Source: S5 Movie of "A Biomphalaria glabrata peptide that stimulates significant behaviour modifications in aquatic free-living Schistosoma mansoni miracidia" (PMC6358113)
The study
The authors collect water conditioned by the freshwater snail Biomphalaria glabrata (BB02 strain), separate it by HPLC, and test the fractions on the swimming of miracidia, the free-swimming larvae of the blood fluke Schistosoma mansoni (Puerto Rican strain).

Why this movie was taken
It is the bioassay of one HPLC fraction of the conditioned water. About 30 miracidia, roughly 2 h after hatching, swim in spring water in a Petri dish, and 2 µl of resuspended fraction (about 1 mg/ml protein) is put in the central area. Single panel, inverted light microscope, no fluorescent marker; colours carry no label information. The printed label reads "HPLC fraction". The caption says the movie is after addition, played at 2x speed; the camera recorded 25 frames per second. No clock or scale bar is visible in the two frames seen. The methods give a field of view of 2.500 × 1.875 mm. The paper does not identify the small specks or dark patches in these frames.

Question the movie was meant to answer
Does adding this fraction change how miracidia swim or where they are found, and if so, how?

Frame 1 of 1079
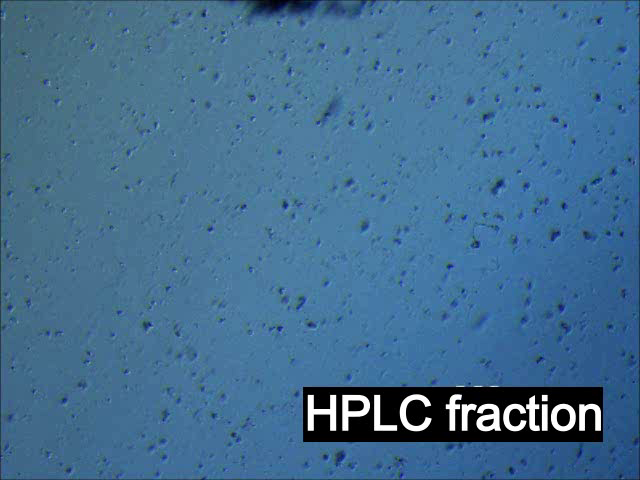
The actors here are miracidia, free-swimming *Schistosoma mansoni* larvae that do not feed and die within about 12 hours unless they infect a snail [PMC11349301]. From other work, each is roughly 150 µm long and driven by cilia on its epidermal plates, while sensory papillae, concentrated at the anterior end, sample the water. Miracidia typically cruise fairly straight at around 2 mm/s. Near *Biomphalaria*-conditioned water they slow, turn more and gather, a response called chemoklinokinesis [PMC9589101]. The assay asks whether one fraction of that water carries such a cue, which would show as altered speed, turning or time spent in this area.

The caption says the movie is after addition, but nothing in this frame shows that the fraction is already here. The field holds no convincing larva: one blurred, elongated smear in the upper middle, about 100 µm long, and a fainter one in the lower right are out of focus and could be marks on the dish. Sparse occupancy is expected, since about 30 larvae share the dish and a cruising one would cross this 2.5 mm field in about a second. The many specks are mostly too small to be miracidia, and the large dark mass at the upper edge is unidentified. Only movement can confirm a larva, so no response can be judged yet.

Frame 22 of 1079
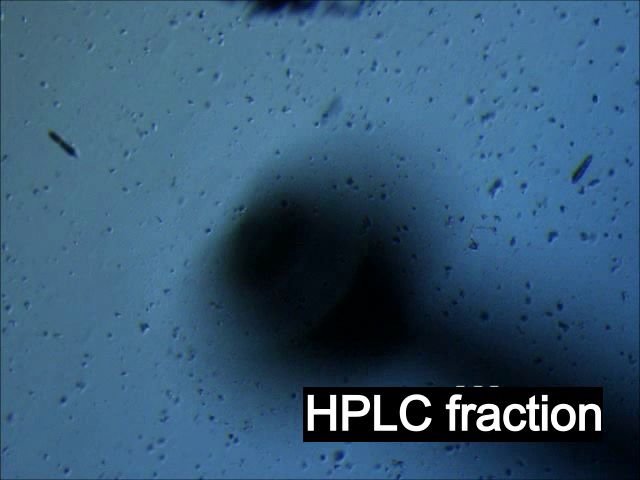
Two miracidia now cruise through the field, one near each side, as the fraction is being brought in: the large blurred shadow that has swept in from the lower right is most likely the pipette tip above the focal plane. Until it arrived no larva was swimming here, so the opening is a baseline of little more than a second. Each larva is a sharp, slender body about 130–150 µm long, the size expected of this stage. The right-hand one came in over the edge and covered about 0.35 mm along its body axis in two frames, about 2.2 mm/s if 2x playback was made by keeping every second camera frame, which fits ordinary ciliary cruising.

The two out-of-focus smears stay put, so neither is a swimming larva.

These arrivals are not evidence of attraction. Diffusion would carry a protein-sized cue far too slowly to recruit larvae this fast, although dispensing could stir it outward.

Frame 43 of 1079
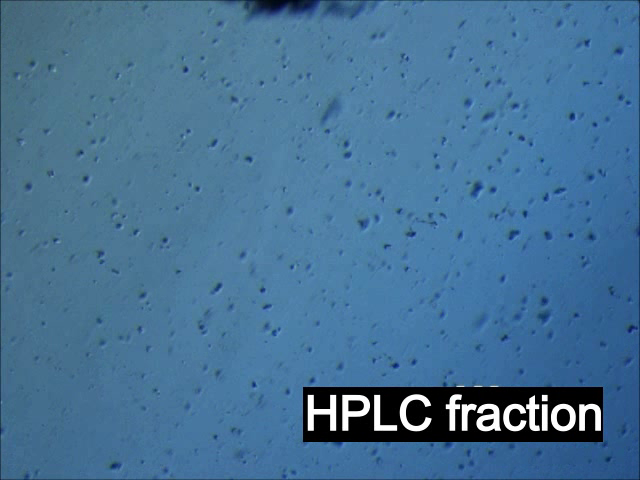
Both miracidia swim through while the fraction is being delivered, and neither stays. The right-hand larva heads inward, turns along the underside of the pipette and leaves on the far side. The left-hand one heads inward past the tip and is then lost, probably behind the pipette or the label. The right-hand larva covered about 0.7 mm in four frames, roughly 2.2 mm/s if every second camera frame was kept, so it keeps its cruising speed right beside the tip.

Faint wavy streaks trail the tip as it withdraws, probably refractive differences where the protein-rich fraction meets spring water. Nearby specks shift by up to about a quarter millimetre, so stirring is probably spreading the fraction faster than diffusion would. The larvae moved much farther than the specks, by their own ciliary beat.

With no clear swimmer left, these passages are best treated as pre-exposure behaviour; the test starts with the next arrivals.

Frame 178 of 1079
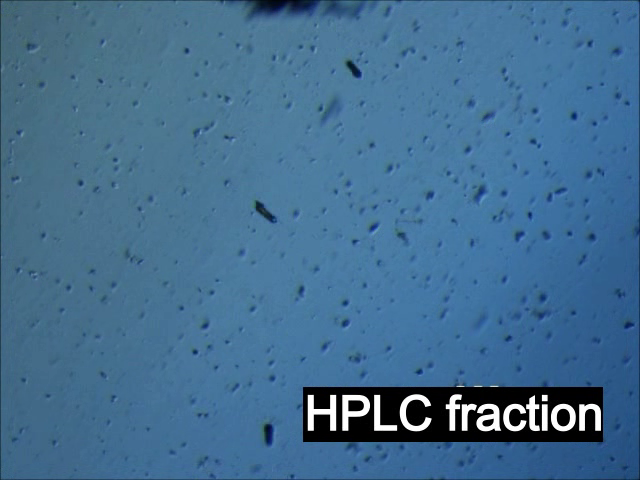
Miracidia that enter the treated area now stay and loop inside it. The field is empty for about a second after delivery, then one larva enters from below and circles in the lower middle for about 2.5 s (if playback is 2x), changing heading by tens of degrees every 0.16 s. Another cuts in straight at about 2.5 mm/s before joining the same area. From then on at least one larva is always in view, rising to two and ending with three, and for long stretches the same one or two bodies trace tangled loops rather than being replaced by newcomers. A typical loop packs 1–2 mm of swimming into a patch about half a millimetre across.

This is what would be expected if the fraction makes larvae turn back rather than cross straight through, as the two did during delivery. Some bodies are bent, as when body-wall muscles help steer a turn. They look only about 85–120 µm long in places, probably through contraction or tilting out of the focal plane.

Specks mostly hold position on one side and drift modestly on the other, so residual flow alone is unlikely to be gathering the larvae.

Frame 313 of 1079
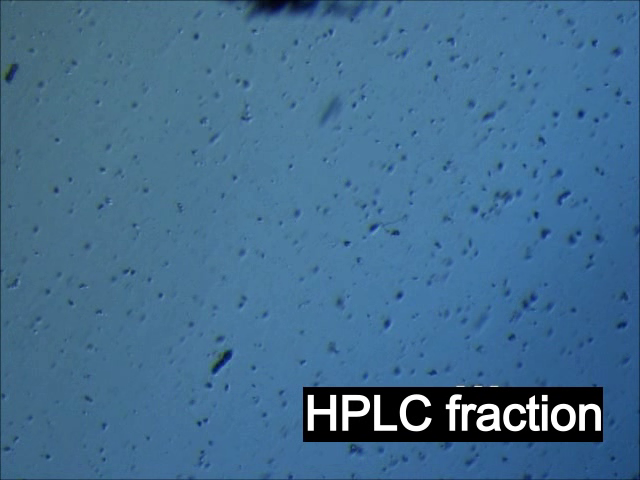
Miracidia keep using the treated area, but they do not build up in it steadily. About three are in view on average, the count runs between one and four, and it is back to two at the end, one of them at the left margin. The field is never empty. Sustained occupancy comes largely from larvae that turn back inside the field: several stay in view for seconds along looped paths, and one spins about the middle of the left half for about 2 s (if playback is 2x), swimming over 2 mm within a patch half a millimetre wide and nearly reversing its heading each 0.16 s. Others only sweep through on long, gentle arcs.

About 30 larvae spread evenly over an ordinary Petri dish should average well below one per field, so this density suggests clustering. The fraction is a plausible cause, but miracidia also respond to light, and the microscope lamp could hold them here without any snail cue.

Several larvae are curved in mid-swim, probably as body-wall muscle steers them, and headings are mixed rather than shared, arguing against passive carriage by flow. Body lengths again reach about 130 µm, which fits the earlier shortening being reversible contraction or tilt.

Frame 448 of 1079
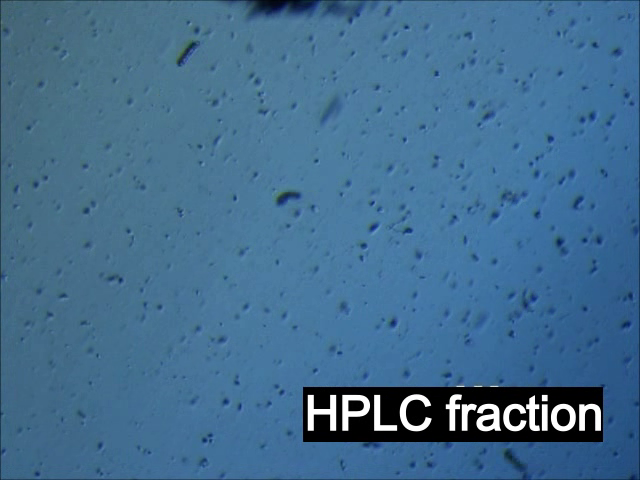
Miracidia are still using the treated area about as densely as before, at roughly three at a time, with the count moving between one and five. Occupancy is sustained without clear accumulation.

The larvae now show two kinds of swimming side by side. Some cruise almost straight across at 1.8–2.5 mm/s (if playback is 2x), covering 1–2 mm before they leave. Others, short and often bent, stay within about half a millimetre for one to two seconds while reversing heading by more than 100° every 0.16 s: two in succession near mid-field, then two together toward the lower right. Those repeated sightings in the lower right are therefore tight turning, the local searching expected near host cue, and not a string of different larvae passing through. One mid-field larva is strongly arched, probably by body-wall muscles contracting on one side to steer.

Protein diffuses only tens of micrometres in a couple of seconds, so any cue patch should persist unless flow or swimming disperses it. Fast crossers in the same water show that not every larva is held, and without a matched control attraction remains unproven.

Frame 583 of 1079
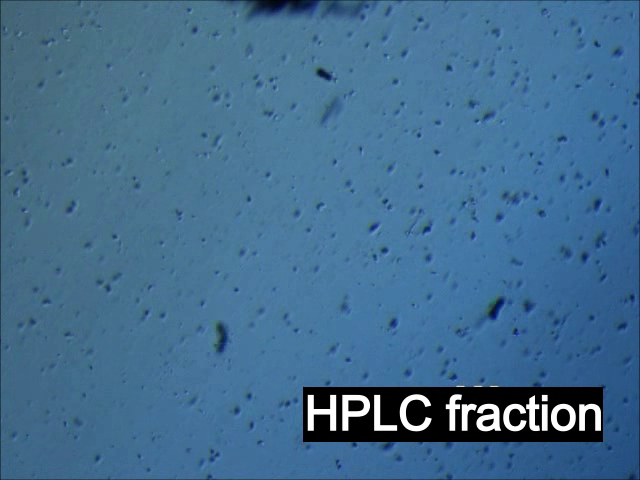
Miracidia come and go from the treated area more unevenly than my last note implied: the visible count falls from three to one, climbs to five, then returns to three. Larvae behind the label would be missed. A brief peak like this fits larvae repeatedly leaving and re-entering better than capture by the fraction.

The clearest behaviour is tight turning on the spot. When the count is lowest, the one larva left is pivoting near the lower right, where it stays for about 3 s (if playback is 2x). Later a curved larva in the lower left flips its heading nearly end for end every 0.16 s and stays within a patch about half a millimetre wide for the rest of this stretch, more than 4 s, although it keeps swimming. Another loops near the lower right at the same time. Half of the heading changes are now above about 80°, the highest of any stretch so far, while a few larvae still cross straight at 2 mm/s. Nearby specks on the right barely move, so flow is not holding larvae there.

Miracidia probably bend by contracting body-wall muscle on one side while cilia keep driving them. Snail cue could trigger this, but so could lamp light.

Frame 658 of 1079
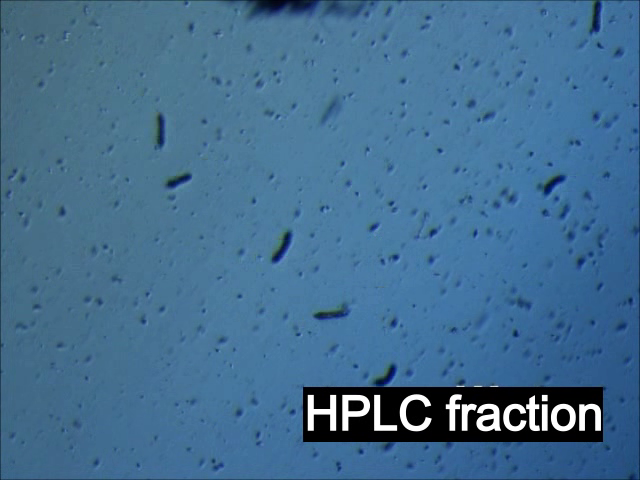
Miracidia are now gathering in the treated area: the count runs from three or four to a brief peak of eight, then stays between five and eight. Arrivals have therefore outpaced departures for the first time, weakening my earlier reading of occupancy without accumulation. Eight is about a quarter of the roughly 30 larvae in the dish, in what is probably a small part of its area.

Retention is also direct. The larva pivoting in the lower left keeps turning there at first and then moves off, and on the right curved larvae take turns circling: one stays within half a millimetre for about 2.5 s (if playback is 2x) while swimming more than 2 mm and reversing heading again and again. Straight crossers at about 2 mm/s still pass between them, so the gathering mixes searching larvae with newcomers. Tight turning of this kind is the response known for host cue.

Specks beside the right-hand larva barely move, and larval headings are mixed, so flow is unlikely to be collecting them. The lamp could still contribute, and only a matched control would exclude it.

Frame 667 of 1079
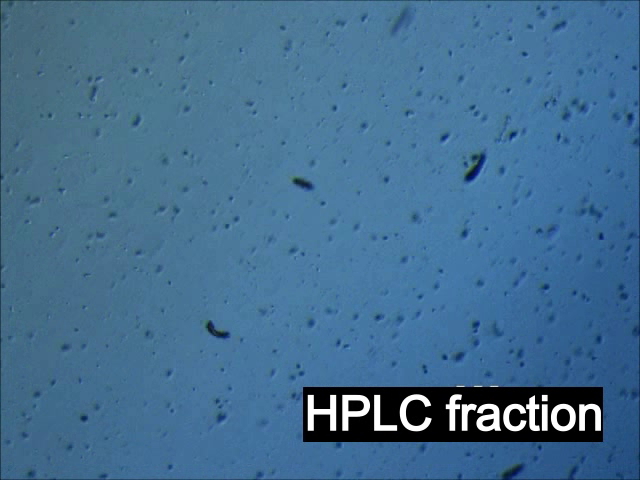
Miracidia are still swimming and bending strongly in the treated area, but fewer are in view, falling from six or seven to four or five, and ending at four. This is not evidence that they are dispersing. The dark mass, the faint smear and the specks all shift together, first about half a millimetre one way and then by nearly 1 mm the other, so the dish or viewing position was moved and the larvae are counted against different water. The smear is therefore a fixed mark. The first shift brings the whole dark mass into view, with a small round body, probably a bubble, beside it.

Before the larger shift, two larvae seem to advance only about a body length in one frame, the right-hand one also swinging to a new heading, while others probably went farther. Larvae then appear hooked or shortened to about 85 µm, with scattered headings, as expected if body-wall muscles steer repeated turns while cilia propel them. This supports active turning, but neither retention nor its cause can be judged across a moving field.

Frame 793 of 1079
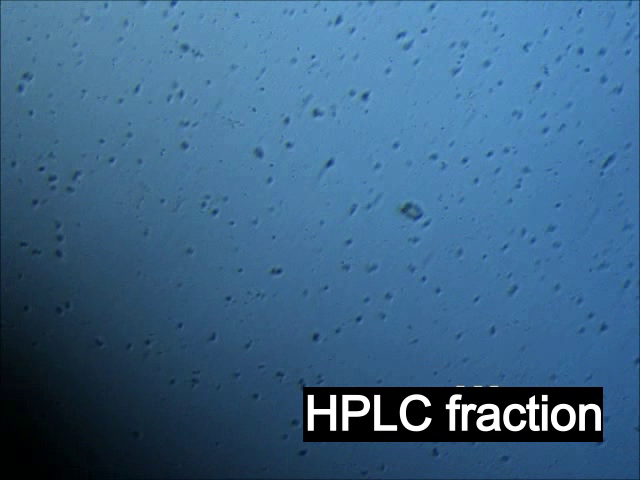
Miracidia become scarce as the view travels away from the treated area, so the absence reflects a different place in the dish and not larvae leaving the fraction. The dish, carried along with all its specks, moves almost without pause. Larvae thin out with distance: three or four, then one, are in view over the first 1–2 mm, and none when the view first reaches about 3 mm out. When it swings partly back, to about 1.5–2 mm from the treated spot, two to four are there again, swimming with mixed headings, one curved. Once the view leaves for good, no clear larva appears in the remaining several seconds, out to about 10 mm. The darkening corner now is probably the edge of the water. The pale-centred oval body of about 100 µm does not look like a swimming miracidium and is unidentified.

Set against up to eight larvae earlier, this empty water supports clustering near the fraction. It also weakens lamp attraction, because the lamp normally stays aligned with the view, yet newly lit water gains no larvae over several seconds. Still, 30 dispersed larvae would leave many fields empty, and larvae present during delivery remain unexplained. Returning to the treated spot would be the stronger test.

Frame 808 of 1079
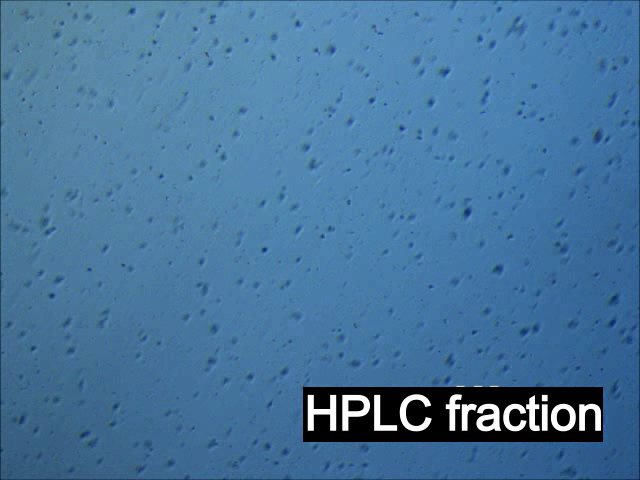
Miracidia appear to be absent from the edge of their water. A thick dark band with a sharp curved border comes into view, most likely the meniscus bending light away, and beyond it lies speck-free ground, probably dry dish. The view then heads back inward and still meets no clear larva, although the band could hide some. The pale oval body keeps its place among the specks throughout, so it is not swimming.

The border lies about 11 mm from the treated spot. If the spot is near the middle, the pool is about 20 mm across, whatever the local curve of its rim; a related version of this assay also used a small pool, a 200 µl aliquot on a Petri dish [PMC6744689]. Thirty evenly spread larvae would then average only about one per two fields, so the two to four larvae usually seen in the treated area, and the peak of eight, were well above chance. This run of empty water, though brief and overlapping, fits larvae concentrated elsewhere, perhaps turning back within the fraction. Only a return to the treated spot can test that.

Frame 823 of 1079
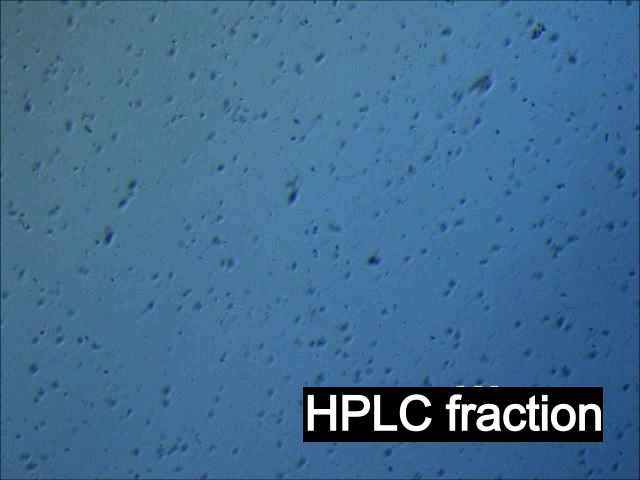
Miracidia still appear to be missing as the view travels roughly 2 mm or more back into the pool, which adds to the evidence that this part of the water holds few larvae. Paired clumps that reach about larval size shift together with the neighbouring specks, by less than 0.1 mm when the view almost pauses. A cruising larva would cover about a quarter to half a millimetre in that time, so the clumps are not swimming. A diagonal body about 110 µm long comes into view last, beside a small granular clump. The same pair, in the same arrangement, was passed on the way out, so it is debris and not a larva.

In a pool about 20 mm across, 30 evenly spread larvae would put only one or two along a path this short. Their absence here is therefore weak evidence by itself, but it matches the empty water met on the way out, as expected if larvae are clustered elsewhere and turning back near host cue. The treated spot has not returned, so retention there is still untested.

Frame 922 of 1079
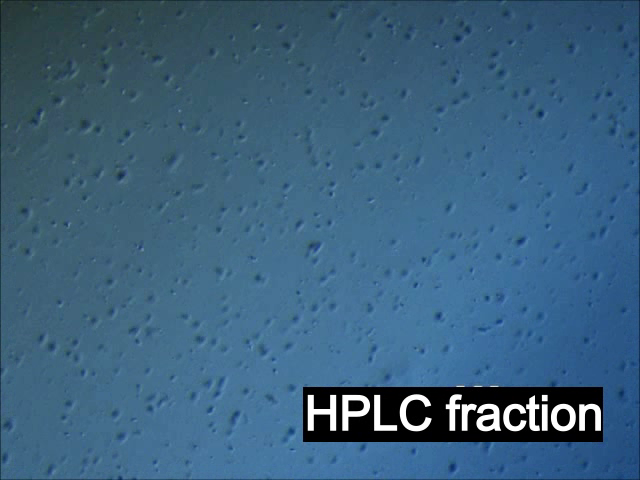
Miracidia are present in ones and twos as the view moves back toward the treated area, and the treated area itself has thinned out. About 3 mm short of it one larva is already turning, and single larvae recur on the way in. The dark mass then returns with the same outline, the same faint smear and the same small round body beside it, so this is the treated area's surroundings. Only one larva, at times two, swims there over about 2 s (if playback is 2x), against up to eight before. While the dish is nearly still, one runs straight at about 2.2 mm/s and the other turns sharply within a few frames. One stays in view as the dish moves off, and then none is seen for the rest of the way out.

The earlier gathering was therefore not permanent. Larvae may have dispersed as the cue thinned or they adapted, or the searching group may simply lie a little outside this framing. A faint curved body about 130 µm long that appears farther out holds exactly still among the specks while the dish pauses, so it is a mark and not a larva.

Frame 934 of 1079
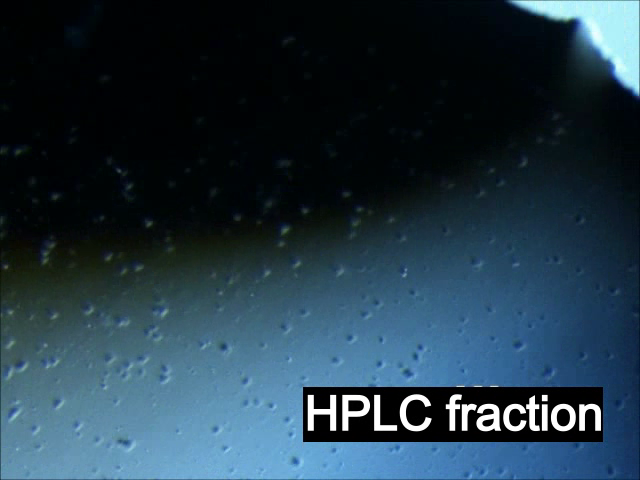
Miracidia again appear to be absent where the water thins toward its edge. The dark band and the bright ground beyond it are probably the meniscus and dry dish, as at the earlier border, although this one is jagged. Specks shine by scattered light inside the band. A larva there should probably show too, at least in its outer part, so my earlier caution that the band could hide some now carries less weight. This border lies about 9 mm from the treated spot, on the side opposite the first, which puts the two edges about 20 mm apart and the fraction near the middle of the pool.

Two larva-sized candidates are not swimming: a granular clump and an elongated body about 80 µm long both shift by about 1 mm exactly with the specks as the dish moves. When the view then slows, nothing travels under its own ciliary beat.

A second empty edge fits larvae staying farther in, but about a second of sampling cannot show that the fraction keeps them there.

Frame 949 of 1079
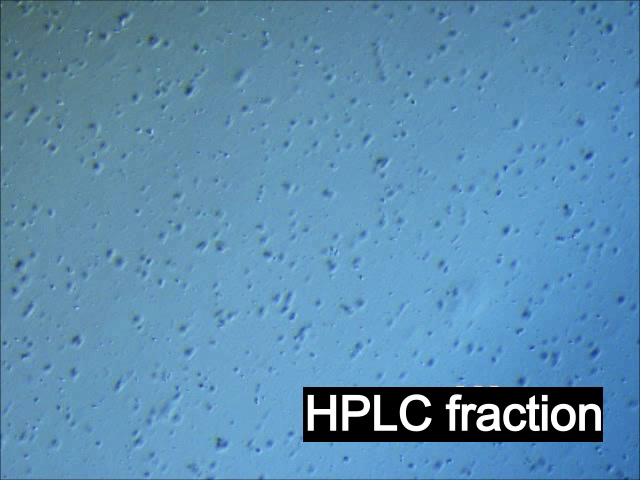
Miracidia still appear to be missing, first at the water's edge and then as the view travels more than 1 mm back into the pool. While the dish is nearly still at the edge, the specks hold their places and nothing swims among them for about a third of a second (if playback is 2x), long enough for a cruising larva to cover over half a millimetre. The blurred streak in the dark band keeps station with the border and looks too large for a miracidium, so it is probably a fixed mark.

A granular body of roughly larval size flashes by during the move inward; it is the same clump passed on the way out, so it is debris. A thin, broken line about 130 µm long lies among the specks at the end and also looks more like debris. Glare could hide a larva briefly during the move.

This adds slightly to the evidence that larvae are sparse here, but avoidance of the edge, retention elsewhere and chance all remain possible, and the treated spot is out of view.

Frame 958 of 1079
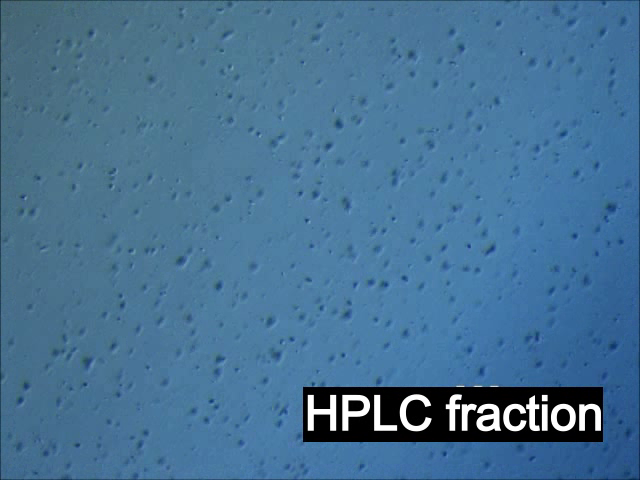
Miracidia still appear to be missing from this stretch of water as the view heads back inward. A curved body about 130 µm long appears briefly near the upper left and looks like a bent larva, but it is not one: it is faint, and it has the same shape as the mark passed on the way out, which held exactly still among the specks while the dish paused. Its curve therefore says nothing about muscle-driven steering. No sharp, dark body like the earlier larvae shows in the views that follow, and the speck pattern is replaced as the dish travels.

This is one more larva-poor sample several millimetres from the treated spot. It covers well under a second and less than one larva per field would be expected here by chance, so it neither shows that larvae avoid this water nor tests retention near the fraction.

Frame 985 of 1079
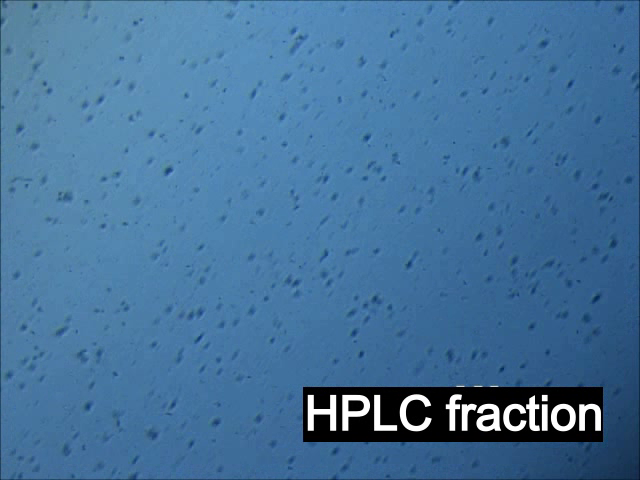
Miracidia swim singly past the dark mass rather than gathering there. One sharp larva appears as the view nears the mass and stays in sight for about half a second. Measured against the specks, it covers about 0.27 mm in two frames, about 1.7 mm/s if playback is 2x, which is ordinary cruising. While the view then almost pauses beside the mass, no larva is seen at first; another body, or the same larva returning, reaches the right margin. A slightly bent one crosses in view soon after, in different water, and is then lost as the view moves on.

The dark mass, faint smear and small round body are again those of the treated area. For a second time it holds one larva or none, against up to eight before, which suggests the gathering was temporary, probably because the cue thinned or larvae adapted. The visit is brief and includes no control, so chance remains possible.

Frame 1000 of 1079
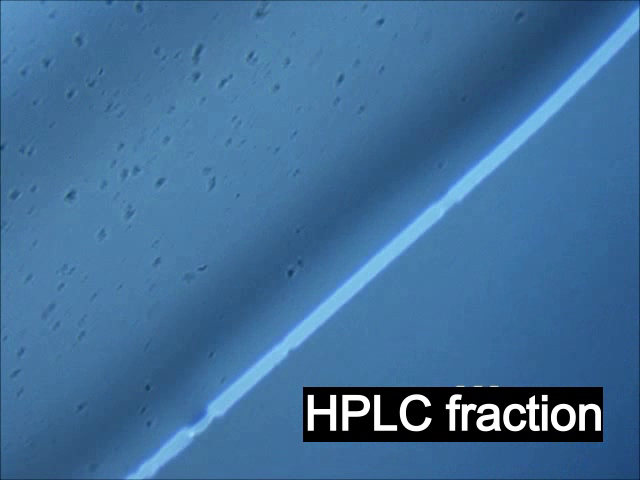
Miracidia again appear to be missing toward the edge of the water, and nothing here shows that they avoid it. As the view moves outward, dark bands and then a sharp bright line come in, probably light bent by a sloping water surface and its contact line, with speck-free dish beyond. Specks thin out near the line, as expected where water becomes shallow.

One elongated body about 80–90 µm long stays with neighbouring specks as the dish moves, so it is not swimming. While the view almost pauses, specks shift only slightly; a cruising larva would cover a few tenths of a millimetre (if playback is 2x), yet none does.

This border is nearly straight and lies roughly 8 mm from the treated spot, so the pool is about 16–20 mm across but not a neat circle. In a pool that size 30 evenly spread larvae would leave more than half of all fields empty by chance, making this absence weak evidence but the earlier count of eight striking. The lack of a control still leaves its cause open.

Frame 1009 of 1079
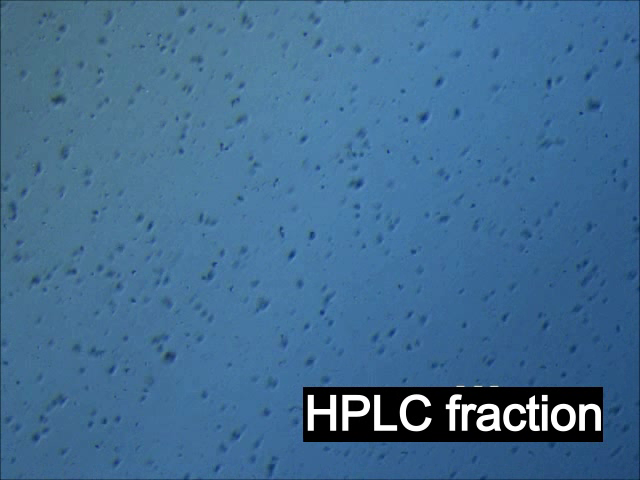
Miracidia remain out of view both at the water's edge and farther into the pool, so this stretch adds another sparse sample rather than a new response. While the edge is nearly still, neighbouring specks move together by only about 0.05 mm, and no larva swims among them; a cruiser should have covered roughly half a millimetre (if playback is 2x). The dish then moves quickly inward, and the specks become much denser. This supports the idea that the water shallows toward its border, because a deeper column probably holds more suspended or settled material.

The largest bodies at the end are granular clumps, some approaching larval length but broken into pieces, with none of the smooth, continuous outline of a miracidium. The absence extends inward, so avoidance of the edge alone would not explain it. Still, the sample lasts under a second, and neither the dark mass nor the smear is visible, so it cannot test retention at the treated spot.

